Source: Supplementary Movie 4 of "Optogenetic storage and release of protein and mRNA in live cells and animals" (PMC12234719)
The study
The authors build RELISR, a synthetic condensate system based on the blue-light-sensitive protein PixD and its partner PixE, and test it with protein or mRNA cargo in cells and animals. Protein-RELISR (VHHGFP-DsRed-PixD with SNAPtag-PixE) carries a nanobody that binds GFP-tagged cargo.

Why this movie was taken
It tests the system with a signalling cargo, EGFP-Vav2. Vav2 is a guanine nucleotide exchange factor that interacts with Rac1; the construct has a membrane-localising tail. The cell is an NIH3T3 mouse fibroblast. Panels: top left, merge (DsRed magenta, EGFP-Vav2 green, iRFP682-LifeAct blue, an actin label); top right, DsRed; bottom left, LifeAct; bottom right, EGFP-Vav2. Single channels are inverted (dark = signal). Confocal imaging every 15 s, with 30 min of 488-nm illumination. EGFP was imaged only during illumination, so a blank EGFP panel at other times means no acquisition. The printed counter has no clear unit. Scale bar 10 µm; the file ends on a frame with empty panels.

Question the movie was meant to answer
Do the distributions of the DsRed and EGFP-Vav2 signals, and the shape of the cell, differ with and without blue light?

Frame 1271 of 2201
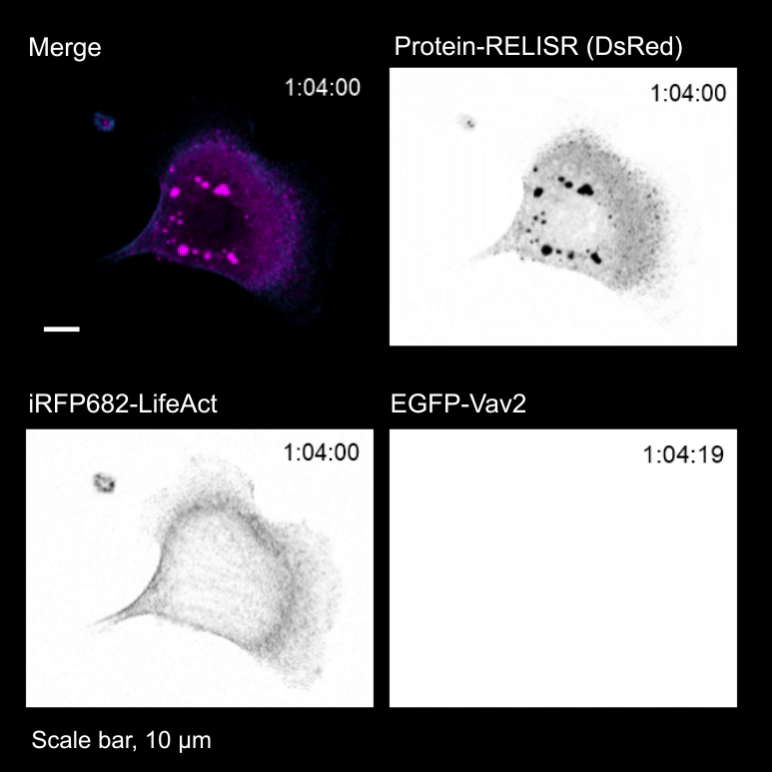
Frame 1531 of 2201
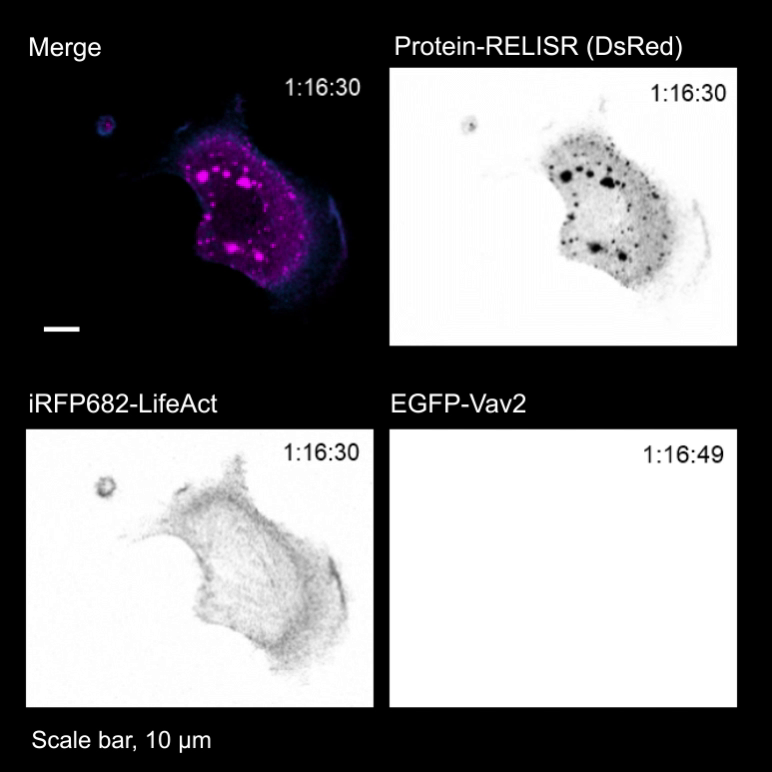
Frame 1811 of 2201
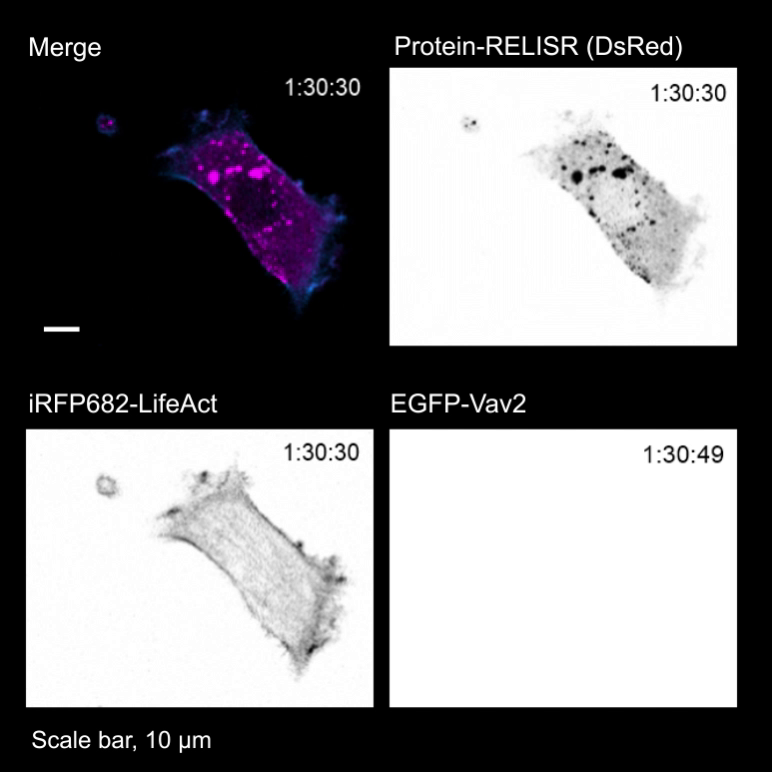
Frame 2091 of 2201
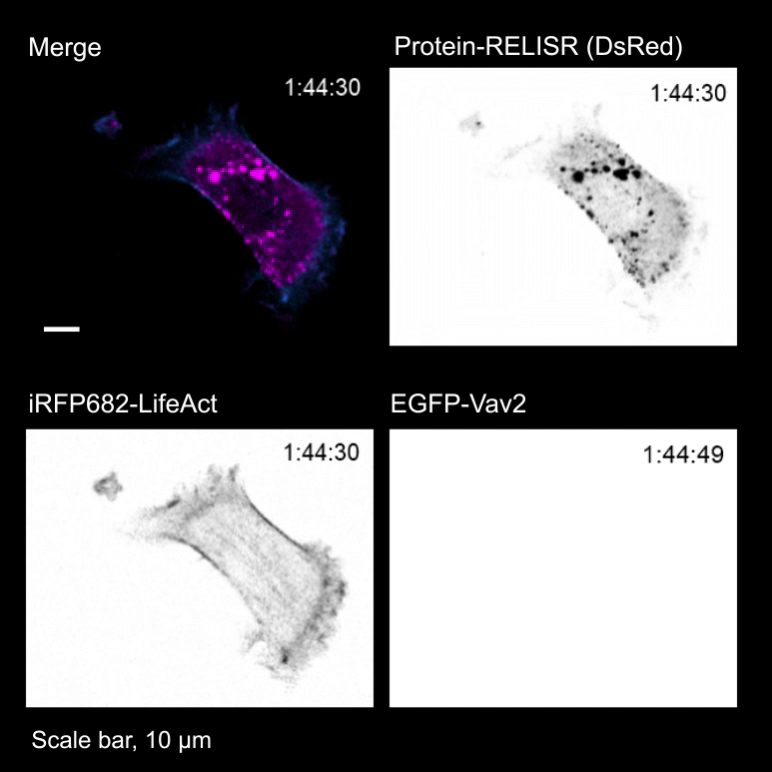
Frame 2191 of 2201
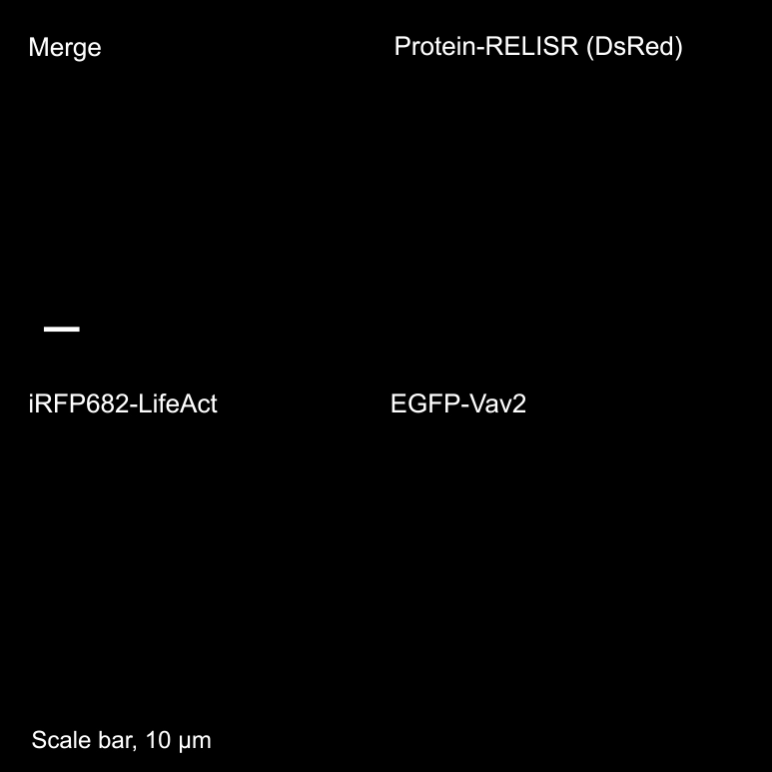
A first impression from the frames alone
Condensates that survived 30 min of blue light break up later, in darkness, as the cell elongates. Seen: the lower clumps persist through the light phase and are still bright at 1:12:30 (frame 1440). They look dimmer from about 1:15:30, one remains at 1:21:30 (1627), and they are replaced by small puncta by 1:24:30 (1690). The upper clumps persist and line up over the same period. Light-driven PixD-PixE separation cannot explain a loss more than 20 min after light off. The loss follows tail release (gone by 1:13:30) and overlaps recoil, rear retraction and cell narrowing. Inference: shear or contractile flow may pull loosely joined condensates apart, so cell mechanics would dissolve or fragment RELISR independently of light. The lower-left clump had already loosened into puncta and regathered before light (frames 251-391), so these lower bodies may be unusually weak aggregates. Movement out of the focal plane is the main alternative.

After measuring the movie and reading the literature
Protein clumps dim late, perhaps by leaving focus
In one cell, two of four tracked clumps of a light-sensitive synthetic protein fade in the dark as the cell narrows; similar clumps elsewhere fade and come back, so drifting out of the thin imaged slice is more likely than breaking up, but no depth images exist to prove it.

The deciding test, depth imaging through tail retraction, was not done, so what follows is a choice between explanations and not a proof.

In this single fibroblast the scaffold forms large clumps around the nucleus, and some survive 30 minutes of blue light. The first reader saw the lower two vanish later in darkness, as the tail let go and the cell narrowed, and proposed that cell mechanics broke them.

The fading is real: 2 of 2 lower clumps fade, first the left (197 to 104, frames 1521-1681), then the right (178 to about 91-106, frames 1621-1701), while 0 of 2 upper clumps do. Bleaching and whole-field focus loss are excluded. Breakup is not shown. Local spots rise only from 10-14 to 13-17 and lose contrast, and the small puncta offered as debris had been forming across the cell beforehand, which the authors describe as dark reassembly.

Two comparisons favour clumps leaving the optical slice. Before light, with the tail attached, the same two clumps faded and recovered (190 to 128 to 201; 169 to 138 to 177) while the upper two stayed flat. In one HeLa cell of Movie 1, in darkness, 8 of 8 scored fades came back, some within about a minute, narrow when bright and wide when faint. The scaffold's mobile fraction is 1.6% (Supplementary Fig. 7), so quick dissolving and rebuilding is unlikely; this does not rule out tearing.

Several measurements speak against this. The lower clumps never return as solid bodies; only a rounded dotted structure appears near the end. They turn granular as they fade. Width did not distinguish faint from bright in the pre-light dip. A simulated blur matches brightness but not the fine texture that remains. Movie 1 is a different cell type and construct. Signal moves from lower to upper regions over the period, which a re-sorting of material would also give. I therefore lower vertical displacement to about 65%, with 20% for mechanical loosening, 10% for re-sorting and 5% for loose clusters splaying in place.

The paper neither reports nor plots the late loss in the text and figures examined. The nearest result opened is condensate splitting and fusion in nuclei squeezed through constrictions. What would be new is only the cytoplasmic, retraction-driven case, which this movie does not establish. The practical point is limited: in these cells, single-plane clump brightness should not be read as release without depth images.

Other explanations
Mechanical loosening or fragmentation during retraction, about 20%. Test needed: blebbistatin, ROCK inhibition or laser cutting; not done. For: timing after tail release, granular decay, slightly more local spots, no solid return. Against: 2 of 2 lower clumps faded and recovered without tail release; 0 of 2 upper clumps fade. The 1.6% FRAP mobile fraction (Supplementary Fig. 7; single cell, three trials) argues against dissolving by exchange, not against tearing.
Re-sorting or slow dissolution unrelated to light, about 10%. For: upper ROI excess rises 80k to 88-90k while lower falls 57k to 29k. Against: low mobility; puncta grow over the whole cell.
Clumps that are loose clusters which splay or rotate in place, about 5%: fits the granular look before light and late; not testable without depth.
Global focus drift, bleaching, saturation or spliced frames, under 1% as sole cause.

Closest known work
PMC12234719 (source, opened): same system and movie; light disassembly and dark reassembly, not late dark loss. Nearest mechanical result, PMC11574006 (opened in passages): in confined migration nuclear condensates deform, fuse and sometimes split (large nucleoli), and it cites condensates splitting or dissolving under pulling force. Same: cell mechanics changing condensate shape and number. Different: nuclear, liquid-like, 2 µm constrictions. What would be new, if real, is only a cytoplasmic synthetic condensate loosened by tail retraction; that is not shown here. PMC9898560 and PMC7985322: abstracts only, not opened. Six searches found no closer report; the search covers titles and abstracts only.

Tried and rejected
Burst of fragments: not found, only a small rise. Excess as mass balance: limited by saturation and moving background; trend only. Gaussian blur: matches peak and total, fails on fine texture. Width as a defocus sign: works in Movie 1 and late in this movie, fails in the pre-light dip. LifeAct texture as focal-plane readout: segmentation caught the panel border, numbers void. Movie 5 spot tracking: 2 of 4 spots faded and returned, but a 1-min interval and small panel allow track swaps; weak evidence.

